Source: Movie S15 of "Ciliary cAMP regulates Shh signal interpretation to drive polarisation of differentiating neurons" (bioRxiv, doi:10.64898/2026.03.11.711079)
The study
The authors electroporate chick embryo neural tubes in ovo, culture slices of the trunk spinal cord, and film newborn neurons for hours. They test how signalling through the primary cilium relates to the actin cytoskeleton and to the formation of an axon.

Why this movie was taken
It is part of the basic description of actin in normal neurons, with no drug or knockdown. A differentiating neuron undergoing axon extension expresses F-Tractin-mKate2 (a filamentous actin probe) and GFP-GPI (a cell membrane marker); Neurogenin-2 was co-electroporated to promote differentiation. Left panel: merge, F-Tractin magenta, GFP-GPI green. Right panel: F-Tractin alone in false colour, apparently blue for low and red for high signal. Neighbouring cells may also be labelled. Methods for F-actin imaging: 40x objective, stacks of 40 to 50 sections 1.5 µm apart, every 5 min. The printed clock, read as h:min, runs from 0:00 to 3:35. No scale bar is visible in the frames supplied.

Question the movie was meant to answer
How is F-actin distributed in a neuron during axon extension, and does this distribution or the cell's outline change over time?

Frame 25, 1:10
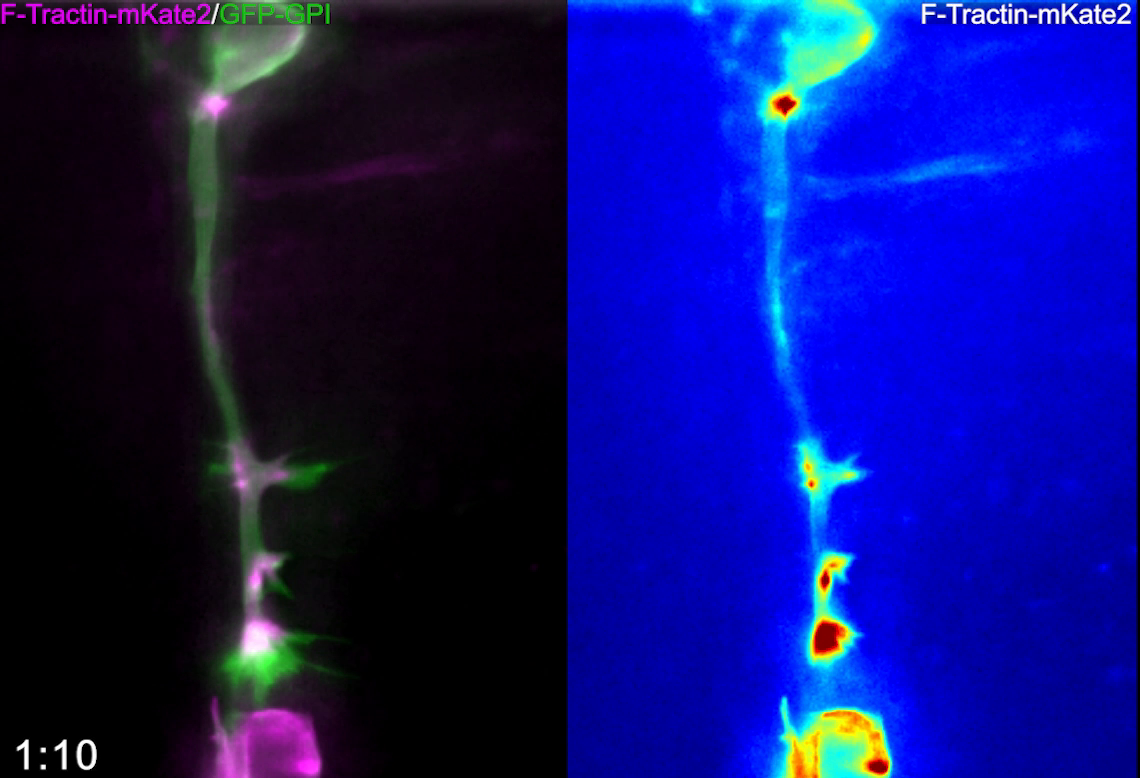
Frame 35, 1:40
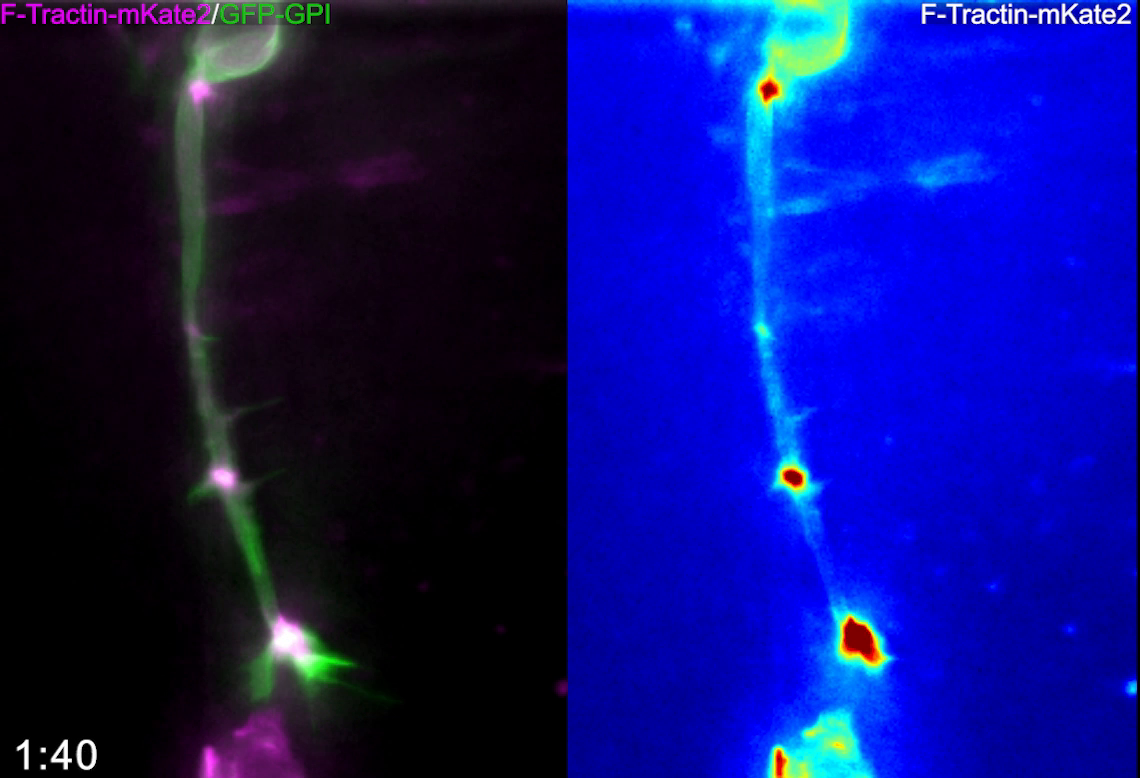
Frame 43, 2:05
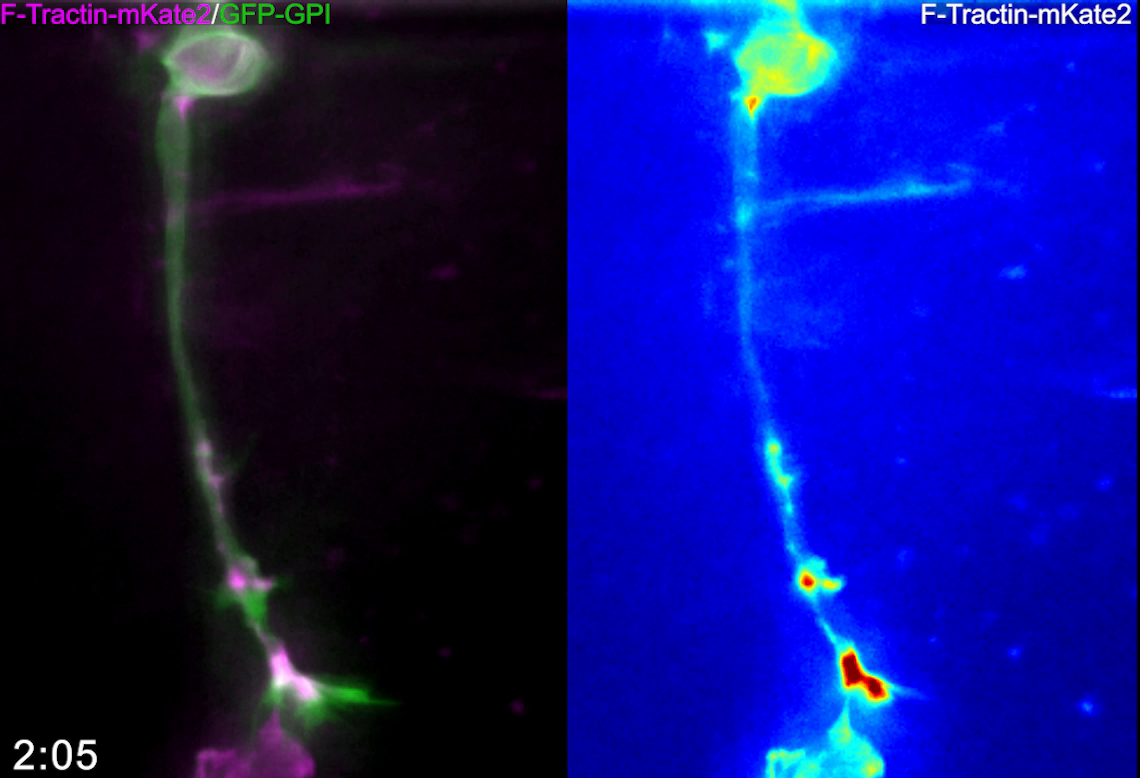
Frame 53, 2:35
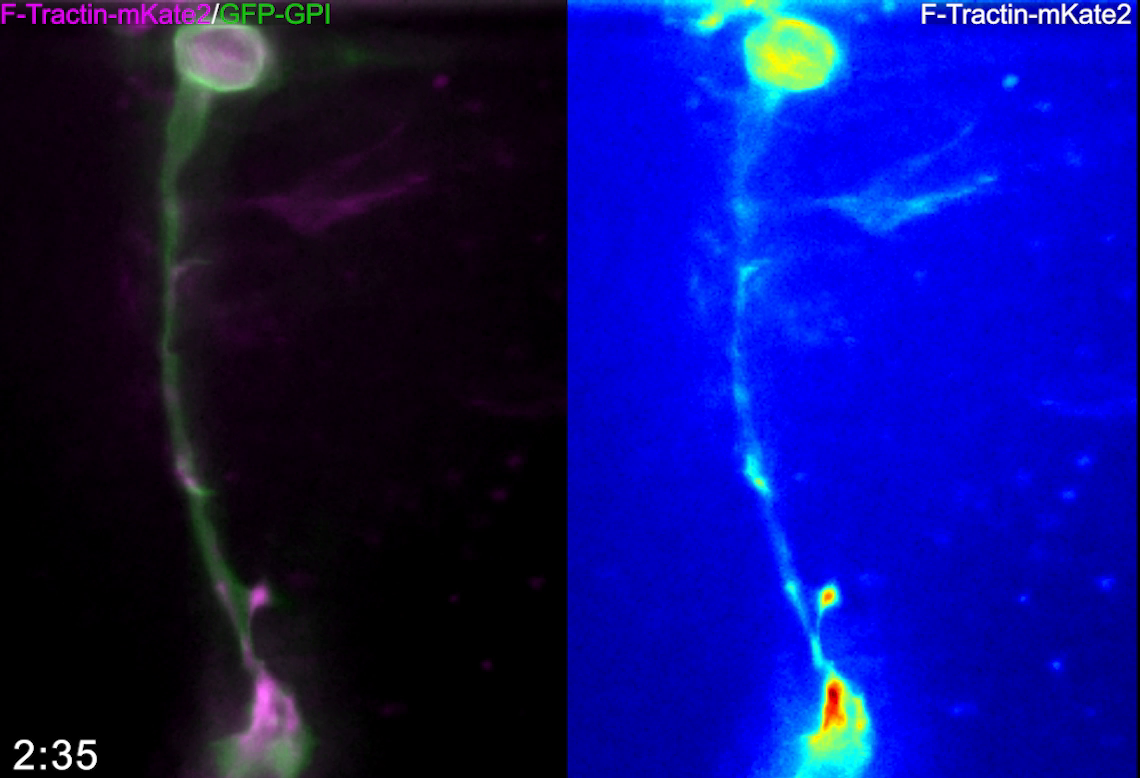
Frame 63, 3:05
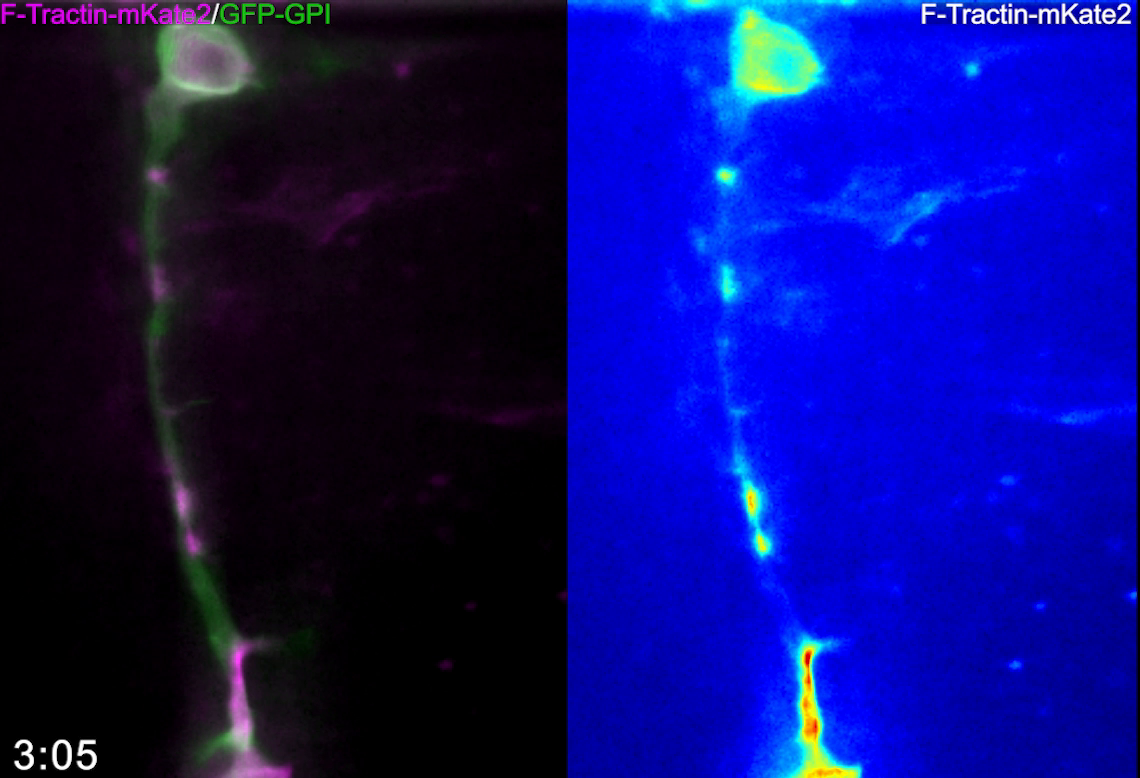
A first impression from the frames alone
The axon keeps reusing one shaft site for F-actin for about two hours. Frames show F-Tractin returning to nearly the same distance from the axon base: at the root of the failed branch (0:50-1:20), where the forward-moving focus stalls (1:35-1:40), and as foci at 1:55, 2:15-2:20, 2:30-2:35, 2:45 and 2:55. The base stays nearly still over this time, so simple drift does not explain it. The site is also close to where the growth-cone neck stood near 0:00. The notes treat these as separate events with local turnover. Inference: a paused growth cone may leave a durable mark (adhesion, septin or cortical scaffold, local mRNA or endoplasmic reticulum) that captures or renucleates actin without maturing into a branch. It also offers a reason why the moving focus stops there.

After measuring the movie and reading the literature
Actin often returns to one axon stretch
In one filmed chick spinal-cord neuron, spots of filamentous actin were found at the same stretch of axon in 16 of 27 time points over about two hours, more often than shuffled spots would be in the image but not clearly so when measured from the cell body, and the cause is unknown.

A newborn chick spinal neuron extends an axon while F-actin patches flicker along its shaft. The first reader saw patches return to one stretch, at a fixed distance from the axon base, and proposed that a paused growth cone had marked it.

The test closest to that wording did not pass over the full period. Measured from the soma, patches fall at the best position in 12 of 27 time points (p=0.12), although 11 of 20 from 1:25 on (p=0.02). Tests against marks on the shaft itself, and block shuffles in soma or tissue coordinates, were not run and cannot be now.

In the image the recurrence is stronger. With duplicates removed and the shaft traced, a patch lies within about 1.2 µm of one position in 16 of 27 time points from 0:50 to 3:00, where shuffles give 10.1 (p<0.001; 0.004-0.019 with blocks). Mean tissue coordinates give 15 of 27 (p=0.004). Signal reaches 4.8 times flank and falls to baseline between, also against the membrane marker. No background step or marked bend explains it. Against this, linked events are not significant, the early and late parts are weak or mixed, drift is uncertain, and two lesser bands exist. These p values are nominal and the site was chosen after viewing. So: partly confirmed, in one neuron. Re-use and one blinking patch cannot be told apart.

The cause is untested. The growth cone was near the site when filming began but advanced steadily; no pause there was filmed. Among five other movies opened, one (S24) offers a parallel: after the actin-rich tip stayed at one level, a focus remained, above 1.5 times flank in 77-89% of 35 frames at rows 190-205, against 0-20% at rows 235-325. That focus is nearly continuous, not recurrent, was not drift-corrected, and lies beside processes of other cells. Cell contact explains it at least as well.

The source paper already reports shaft accumulations, dispersed and linked to transient protrusions, in 41/45 cells, and shows this neuron in Fig 4B and the S24 neuron in Fig 5B. I found no statement about repeated positions, but Figs S4 and S5 and most of the Methods are unread. No outside paper was opened; searches gave only abstracts on local hotspots at branch sites, and the growth-cone-pausing precedent is from memory.

What is left: a suggestive fixed-position recurrence in one neuron, with its reference frame unsettled and its cause open.

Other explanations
1. Chance, distal enrichment of patches, or unresolved drift: about 40%. FOR: soma-relative p=0.12, event test p=0.15-0.43 at zero drift, site chosen after viewing. AGAINST: image-coordinate time-point and block tests p<0.001-0.025 over the two main windows, profile test p<0.01 at zero drift.

2. One long-lived patch that dims and brightens rather than re-use. Not separable at 5-min sampling; included in the 60%.

3. Contact with a neighbouring cell at a fixed tissue position (20%). FOR: 15/27 in tissue coordinates against 12/27 from the soma; in S24 the focus lies beside transverse membrane-labelled processes. AGAINST: in S15 the labelled transverse process crosses at rows 155-215, not 473. Unlabelled cells cannot be excluded; no contact marker exists.

4. Shaft bend: unlikely. Mean slope 0.24, 0.19, 0.25 at rows 440, 460, 480, a small dip only.

5. Imaging artefact: unlikely. Background rows are smooth near 470, duplicates removed, F-Tractin/GFP rises, linear merge channel used instead of the saturated colour panel. Compression or projection effects were not tested.

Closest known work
Nearest paper opened: only the source preprint 10.64898/2026.03.11.711079. It already has the shaft accumulations and their transient protrusions; what is left is repeated use of one position. No outside paper was opened (no calls remain), so novelty against the literature is not tested.
Seen as search results only: PMC5563073 (not opened), RNA granules dock at branch-emergence sites with beta-actin synthesis hotspots in retinal axons; same idea of a local resource, different molecule and stage. PMC8916118 (not opened), axon branches as organelle hotspots by cryo-ET; static. PMC3121664 (not opened), in vivo F-actin imaging in zebrafish Rohon-Beard axons; whether it describes fixed sites is unknown. PMC8899016 (not opened), collaterals from axonal filopodia in sensory neurons.
Lead from memory, not a test: Szebenyi and colleagues, 1998, axon branches from regions demarcated by growth-cone pausing. A search with those words did not return it.

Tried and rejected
Event-linking test: not significant. Soma-relative test, full window: not significant, p=0.12. Constant 0.3 px/min frame: weaker overall (p=0.13), stronger late (p=0.002). Fixed background step at row 470: none. Shaft bend: none of note. Soma-edge width measure: unreliable, dropped. Phase correlation on the transverse process: not used as tissue drift, since it may move itself. S22 kymograph: too coarse to register. Not run: block shuffles in soma or tissue coordinates, shaft-intrinsic registration, shuffle tests in S18, S22 and S24, perturbed movies, Figs S4 and S5.

